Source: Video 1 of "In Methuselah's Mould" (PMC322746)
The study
The feature reports on several laboratories that study ageing. Kenyon's group works on the nematode Caenorhabditis elegans and asks what role genes such as daf-2, which encodes a receptor similar to those for insulin and IGF-1, play in ageing. Four clips accompany the article: normal worms and daf-2 mutants, each at day 1 and day 13 of adulthood.

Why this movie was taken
It is the normal, young-adult clip of the set. It opens with a blue title card reading "WILD-TYPE ADULT DAY 1", followed by a single-panel view of normal (wild-type) nematodes. No fluorescent marker or stain is mentioned, and the yellow-brown colour is not described as reporting anything. Day 1 is the age in adulthood, not a running clock. Magnification, scale, frame interval, playback speed and culture conditions are not stated.

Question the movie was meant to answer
What do wild-type worms look like, and how do they behave, on day 1 of adulthood?

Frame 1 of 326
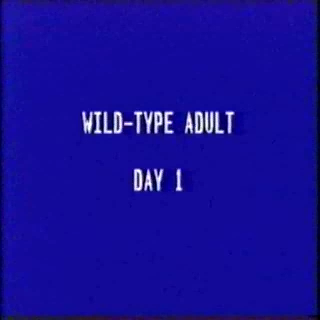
The system is the young adult nematode *C. elegans*, a worm about a millimetre long with a transparent body. Four bands of body-wall muscle lie beneath an elastic cuticle, held taut by internal pressure. Motor neurons excite muscle on one side while inhibiting the other, and this alternation travels along the body as a bending wave that pushes the worm over a surface. The pharynx pumps in bacteria, the intestine digests and stores nutrients, and in hermaphrodites the gonad is beginning its egg-laying peak around day 1.

In the wild type, insulin-like peptides activate DAF-2, whose PI3-kinase/AKT pathway keeps the transcription factor DAF-16/FOXO largely out of the nucleus. From other work, weakening DAF-2 frees DAF-16 to switch on stress-resistance and maintenance genes, roughly doubling lifespan. Ageing muscle normally deteriorates and movement slows, so locomotion gives a visible readout of whole-animal health. This clip sets the youthful baseline against which day-13 worms and *daf-2* mutants can be judged.

No worm is visible yet: the title card establishes only that the animals have intact DAF-2 signalling and are on the first day of adulthood. Their posture, movement and tissue condition remain to be seen.

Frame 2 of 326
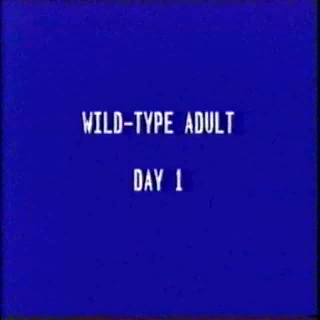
The worms are still out of sight: the title card is unchanged, so this interval tells us nothing about how young wild-type animals move, feed or hold their posture. The lack of visible motion belongs to the card and should not be read as quiescence in the worms.

One refinement to the earlier note: the label gives genotype and adult age only, so intact DAF-2 signalling is inferred from "wild-type" rather than measured here. Once animals appear, the informative signs will be whether bending waves pass smoothly along the body and whether worms move without being prodded, since both depend on motor neurons and body-wall muscle working together.

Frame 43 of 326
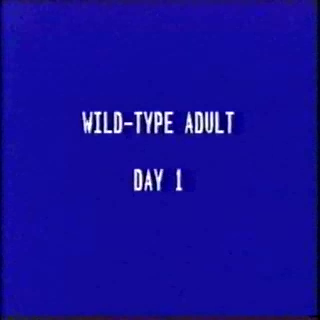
The worms remain unseen through frame 43, because the title card fills the whole interval; nothing can yet be said about their locomotion, feeding or tissue condition, and the card's frames are no measure of how long any animal rested or moved.

One limit is worth setting before they appear. Crawling tests the whole chain from sensory neurons through motor circuit to muscle, so vigorous movement would argue that all of it works, whereas a slow or still worm would be ambiguous. In other work, well-fed young adults slow down on bacteria through dopamine signalling and sometimes dwell in one place while feeding, so a pause on day 1 would not by itself mean weak muscle. Since the culture conditions are not stated, the presence of food will have to be judged from the scene itself.

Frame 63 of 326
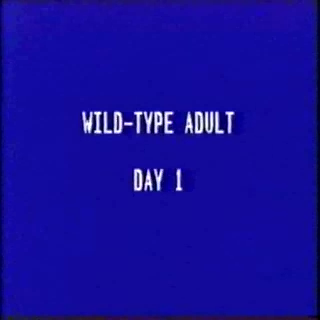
The worms have still not come into view: the title card holds through frame 63, so no day-1 animal has yet shown how it moves, feeds or carries its body, and the earlier expectations are neither supported nor weakened.

One point will help when they appear. From other work, day 1 comes before most of the visible decline in wild-type tissues: body-wall muscle still has orderly sarcomeres, and the motor neurons driving it still release transmitter well, whereas transmitter release falls in early ageing and muscle structure frays later. A sluggish worm on day 1 would therefore more probably reflect a behavioural state, such as feeding in place, than worn-out tissue. The same posture on day 13 would be harder to interpret, which is why this clip is needed as a reference.

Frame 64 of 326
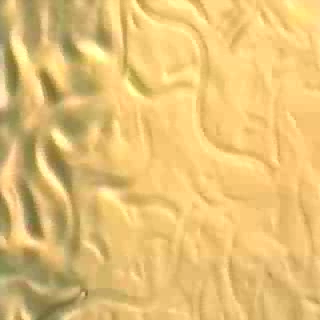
Worms have been crawling over this surface: smooth, sinuous grooves wind and cross over much of the field, the kind of imprint a nematode leaves when its bending wave presses into soft agar or a film of bacteria. In *C. elegans* on agar, a capillary water film holds the animal against the surface, and each body segment follows the one ahead, so one propagating wave leaves one wavy track. The many overlapping tracks suggest repeated travel, though they cannot say when it happened or which animals made it.

The thicker, ridged material along one side is probably bacterial lawn ploughed up by worms. If so, food is present, and slowing or dwelling there would be expected. One worm is probably already in view: a small, sharply dark-rimmed point sits at the open end of a furrow on the edge of the ridges, and its crisp outline differs from the soft shading of the furrows. Other curved forms could also be worms, but transparent bodies are hard to tell from furrows in a still view. The scene has simply cut from the title card, so no movement can be judged yet; forms that shift against the fixed tracks will reveal the animals.

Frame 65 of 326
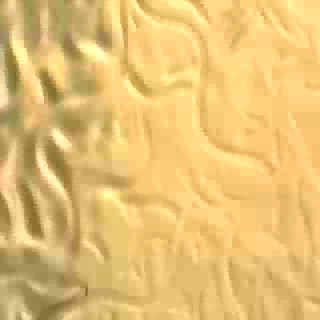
The probable worm tip at the end of its furrow has become a small dark hook, and may have edged forward, but the change is too small to count as crawling. The tracks and the thick ridges of the probable bacterial lawn keep their outlines, and none of the other curved forms bends or slides. The tint fading from the ridged area is the video settling after the cut, not a change in worms or bacteria, and it blurs the tip's own shift.

So little change says little about the animals. In other work, *C. elegans* crawling on agar takes roughly two seconds to complete a body bend, because each wave of muscle contraction has to push against the drag of the surface. If the clip plays near real time, which is not stated, a bend would hardly advance between neighbouring frames. The hook is the best candidate for a living animal, while the thick ridges could be either furrows or resting worms; a longer interval is needed to tell them apart.

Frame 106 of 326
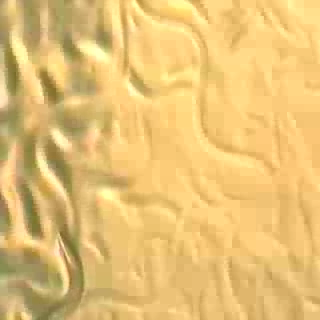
The worm whose tip lay at the end of a furrow is now crawling, with no prodding in view, the first clear movement this clip offers. Its tapered end pushes out of the thick ridges and travels up along their edge, quickly until about frame 80, then more slowly as it turns inward toward the ridges. The body behind bends smoothly into a hook, with no kink. That shape fits muscle contracting on the inner side of the curve while the opposite side relaxes, gripped by the surface so that bending becomes thrust.

The leading end is probably the head, since *C. elegans* mostly crawls forward, but a reversing worm would lead with its slender tail, and this view cannot exclude that. The slowing with a turn could be steering, probing for food, or resistance from the ridges. The neighbouring ridges hold their outlines, so most are probably furrows, though resting worms remain possible.

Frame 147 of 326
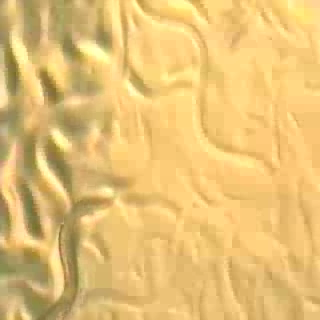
The worm continues its crawl by reversing its bend: the front, which had pointed toward the ridges, straightens upward and then curves the other way, out over the smoother surface. The curve behind it also flattens, leaving a shallow S. Motor neurons have probably switched excitation to the opposite muscle bands. Because *C. elegans* crawls lying on its side, these are dorsal and ventral bands. The earlier inward turn now looks more like one phase of this undulation than deliberate steering.

The nose makes most of its advance by about frame 127, then slows to roughly a third of that pace while it dips, lifts, dips again and lifts at the mouth of an existing groove. The trunk does not stop with it: body texture slows at first, then keeps sliding forward, and thicker body fills the bend behind the nose. The worm is thus still propelling itself while its head sweeps. Together with its rather blunt end, this strengthens the case that it is the head, since the hermaphrodite tail is whip-like. The swings fit foraging, in which head muscles move the nose somewhat independently of the body, so the nose is probably probing or feeding locally, though pharyngeal pumping cannot be resolved.

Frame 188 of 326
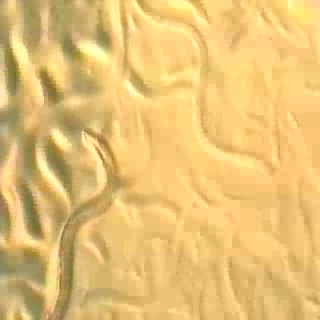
The worm turns its front away from the groove it had been probing, extends upward, then curls back toward the ridges, sending a new bend backward along the body. The bend behind it stays near the same spot on the surface while thicker parts of the body slide into it, so the wave runs backward about as fast as the body moves forward. Surface grip probably resists sideways slip, so muscle contraction becomes forward thrust. In other work, stretch-sensitive B-type motor neurons help pass each bend to the segment behind [PMC8560089], which would suit this follow-the-leader motion, although neuronal activity is not visible here.

Progress is uneven. The front extends by about frame 161, then draws back slightly and hesitates until about frame 170. This time the trunk nearly stops too, unlike the earlier nose sweeps, when it kept sliding. Both then move off together, faster than before. The whole animal therefore paused briefly and restarted, which looks like a behavioural pause rather than weak muscle. A reversing worm would also lead with a tapered end, but sustained travel with the same end in front favours forward crawling, and the alternating bends indicate coordinated control of opposing muscles in this young adult.

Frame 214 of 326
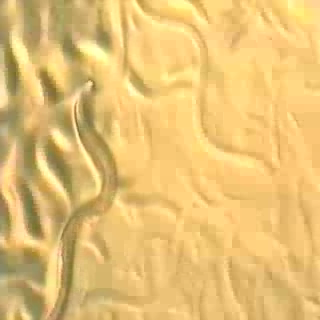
The worm starts the next half-cycle of its crawl at the front end. The tip, which had been curled toward the ridges, swings upward and then bends back toward the smoother surface. This probably reflects muscle excitation switching sides in the head. In other work, head motor neurons such as SMD and RMD help generate these alternating bends, which motor neurons along the body then pass backward.

The swing outruns the body at first, with most of the extension by about frame 201. A brief slowing follows, then the tip turns outward as the body keeps sliding through. The older curve stays almost fixed on the surface while progressively thicker segments fill it, so the bend is travelling backward along the worm without obvious slip. A fresh bend is thus forming at the front while the older one is still in use, the overlap that keeps thrust continuous. With no long stall this time, the earlier probing pause looks still more like behaviour than limited muscle capacity.

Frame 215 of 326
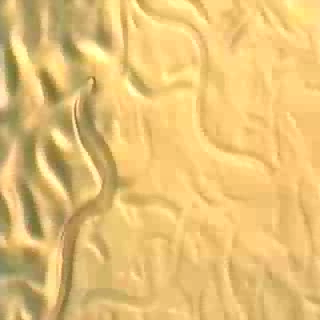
The worm holds essentially the same crawling posture across this single-frame step, with both body curves in place and the tip perhaps edging slightly further upward, a shift too small to count as a new head swing. That is expected partway through an undulation: the bending wave needs many frames to travel along the body, so neighbouring frames catch nearly the same pattern of muscle contraction, and this is no evidence of a pause. The body's warmer, smoother look is a video-compression refresh shared with the background, so it does not report a change in the gut or muscle.

The unchanged curves still fit a body sliding along its own path, but one step cannot test that. Whether the outward turn at the front deepens and passes backward as the next body bend remains to be seen.

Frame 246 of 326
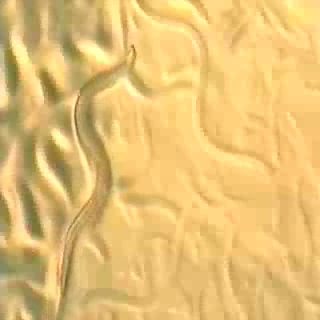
The worm turns its outward head swing into a full body bend, answering the question left at frame 215. The tip arcs over toward the smoother surface by about frame 225, then the front extends quickly to an old groove by about frame 230. Thicker segments follow it around the new curve, which stays near the same place on the surface, as expected when each segment repeats the contraction of the one ahead.

On meeting the groove the front hardly advances for several frames and much of the trunk behind slows too. From about frame 237 the tip flexes the opposite way, and by frame 246 it has crossed to the groove's far side and points roughly parallel to it. This is probably the next head half-cycle, though contact with the groove wall may also turn the nose mechanically or through touch.

The older bend farther back flattens and slides toward the ridges by about a third of a body width, so the surface no longer holds that part of the body fully against sideways slip. The rear body now narrows, probably toward the tail, which further supports forward crawling.

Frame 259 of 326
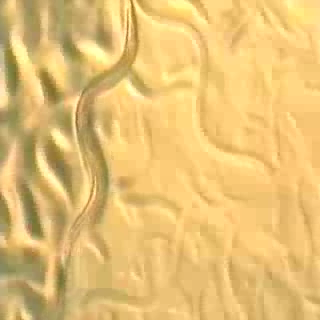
The worm speeds up as it turns its latest head swing into another body bend. Its front runs alongside the old groove, on the outer side rather than inside it, and reaches the edge of view by about frame 258, at roughly twice its average pace since frame 106. Thicker segments follow the nose through the turn. Stronger or faster bending waves, or easier ground away from the ridges, could each explain the faster travel. Since the worm runs beside the groove rather than between its walls, guidance by the walls is doubtful, though it could still be following an edge by touch or simply keeping its heading.

At the rear, the tapering body draws up through its own curve and leaves a furrow where it had lain. Around frame 257 nearly the whole animal is in view, so one body length nearly fills the field and the pace is about 1% of a body length per frame. Front and rear advance together, so the whole animal is travelling rather than just stretching its head. The older bend continues to slide toward the ridges, its outer edge now more than half a body width from where the front first laid it, partly because the thinner rear is passing. The narrowing trailing end makes forward crawling still more likely, although the finest part of the tail cannot be separated from the furrow.

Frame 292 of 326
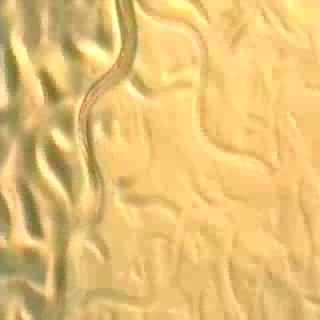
The worm keeps crawling forward and keeps its faster pace, now drawing its tail through the bends its front made earlier. With the head out of view, thicker mid-body fills the leading curve, while the narrowing trailing end withdraws toward the ridge-side bend without a long stall, at a little over 1% of a body length per frame, two to three times the front's usual rate before it met the groove. The body still in view moves at a similar speed, so the whole animal is travelling faster rather than only pulling in its tail.

The rear bends persist as the tail passes, but the tail does not retrace the front's path. At the older outward bend it passes nearly a body width inside the line the head took. Shallower posterior bends, sideways slip through soft material, or forward pull on the thin rear could each make it cut the corner. The emptied furrow behind it shows how the surrounding tracks could have formed, and that such a track records the tail's last route rather than the head's first one.

The tapering end makes forward crawling nearly certain and favours a hermaphrodite over a male, whose tail ends in a blunt fan, although the tip itself blurs into the furrow.

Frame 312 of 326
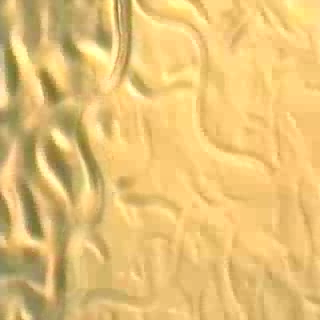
The worm keeps crawling forward, drawing its tail out of the ridge-side bend and into the next, outward one. The tapering end withdraws at an almost unchanged pace through the whole interval, a little over 1% of a body length per frame, so the faster travel begun near the groove is sustained. In *C. elegans* the fine tip behind the anus is mostly skin and cuticle with little body-wall muscle, so it is probably pulled along passively by the muscular body ahead.

As at the earlier outward bend, the rear does not hold the front's line: the body in the new outward bend slides inward by about a third of a body width as its thinner part passes. The tail itself narrows to a point around frame 302, so forward crawling and a hermaphrodite remain the best reading.

The abandoned furrow stays fixed and keeps the worm's bends, though flatter than the head made them, supporting the idea that crawling animals carved the surrounding tracks.

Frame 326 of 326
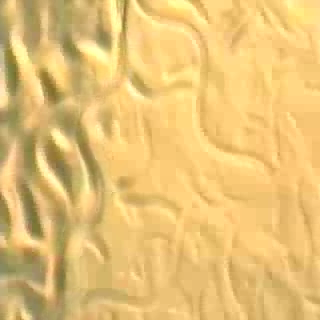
The worm completes its forward crawl by drawing its tail out past the last bend, still at the same pace until little can be told from the surface. Progressively thinner parts of the body replace thicker ones until only a thin sliver, either tail tip or groove edge, remains near the edge of view. The thinning rear again shifts inward, ending about half a body width from the line the front took and lying over the old groove beside which the front had run. Thrust now probably comes mainly from muscle farther forward, out of sight, with the fine tip trailing.

The neighbouring ridges have kept their shape throughout, so most are probably furrowed bacteria, although still worms cannot be excluded.

This day-1 wild-type animal moved with no visible prodding, passed alternating bends from head to tail, paused briefly and restarted, and then sped up, as expected of sound motor circuits and muscle. Its slowest stretches were therefore not the limit of what it could do. One worm with no time scale gives a behavioural baseline but no absolute speed, and says nothing directly about DAF-2 activity.

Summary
*C. elegans* crawls by contracting body-wall muscle on one side while relaxing the other. Motor neurons pass this alternation from head to tail, and surface grip turns each bend into thrust. The title card fills frames 1–63. At frame 64 the scene shows a track-covered surface beside thick ridges, probably furrowed bacteria, with the worm's tip just visible. By frame 106 the worm is crawling along the ridge edge with no visible prodding. Between about frames 127 and 147 its nose sweeps at a groove mouth and gains little ground while the trunk keeps sliding forward; the whole animal then pauses briefly at about frames 161–170 and restarts. The front makes new alternating bends (frames 188–246), while the bend behind stays almost fixed until about frame 215 and then slips toward the ridges. The front meets an old groove near frame 230, turns alongside it, speeds up and leaves view near frame 258. The tapering rear follows at two to three times the earlier pace, cutting inside the front's path and leaving a furrow by frame 326.

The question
The movie answers partly. It shows one wild-type day-1 adult as a smooth, slender worm that moves without visible prodding, forms regular alternating bends without kinks, pauses briefly, restarts and can speed up. Frames 106–258 show the head and bends best; frames 259–326 show the rear following. Travel is about half a percent of a body length per frame at first and a little over 1% later. This fits sound motor circuits and muscle, although neither was measured. Appearance is answered less well, because pharynx, gut, gonad and eggs cannot be resolved. A single animal cannot show typical behaviour, and without a time scale there is no absolute speed. The effects of age and *daf-2* need the companion clips.

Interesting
First, the worm halts at an existing groove, turns beside it and then roughly doubles its pace (frames 230–259). I am confident of the turn and the acceleration, but unsure the groove caused either, since the front ran beside it rather than in it. Touch receptor neurons of the body wall do respond to surface mechanics [PMC13518797]. Moulded blank grooves and touch-defective *mec-4* mutants could separate mechanical, touch and chance explanations.

Second, the tail passes nearly a body width inside the bend its head made (frames 215–292), so the rear does not simply follow the leader. I am confident of the slip, less sure whether it reflects shallower posterior bends or soft ground giving way. Tracking midlines on agar of different stiffness, with calcium imaging of posterior muscle, could tell these apart.

Third, the nose sweeps with little advance while the trunk keeps sliding (about frames 127–147), suggesting that head movement can be partly uncoupled from body propulsion. I am moderately sure of the uncoupling, less sure that it is foraging. Higher-magnification tracking of pharyngeal pumping, with calcium imaging of head and body motor neurons, could tell probing from feeding or mechanical resistance.

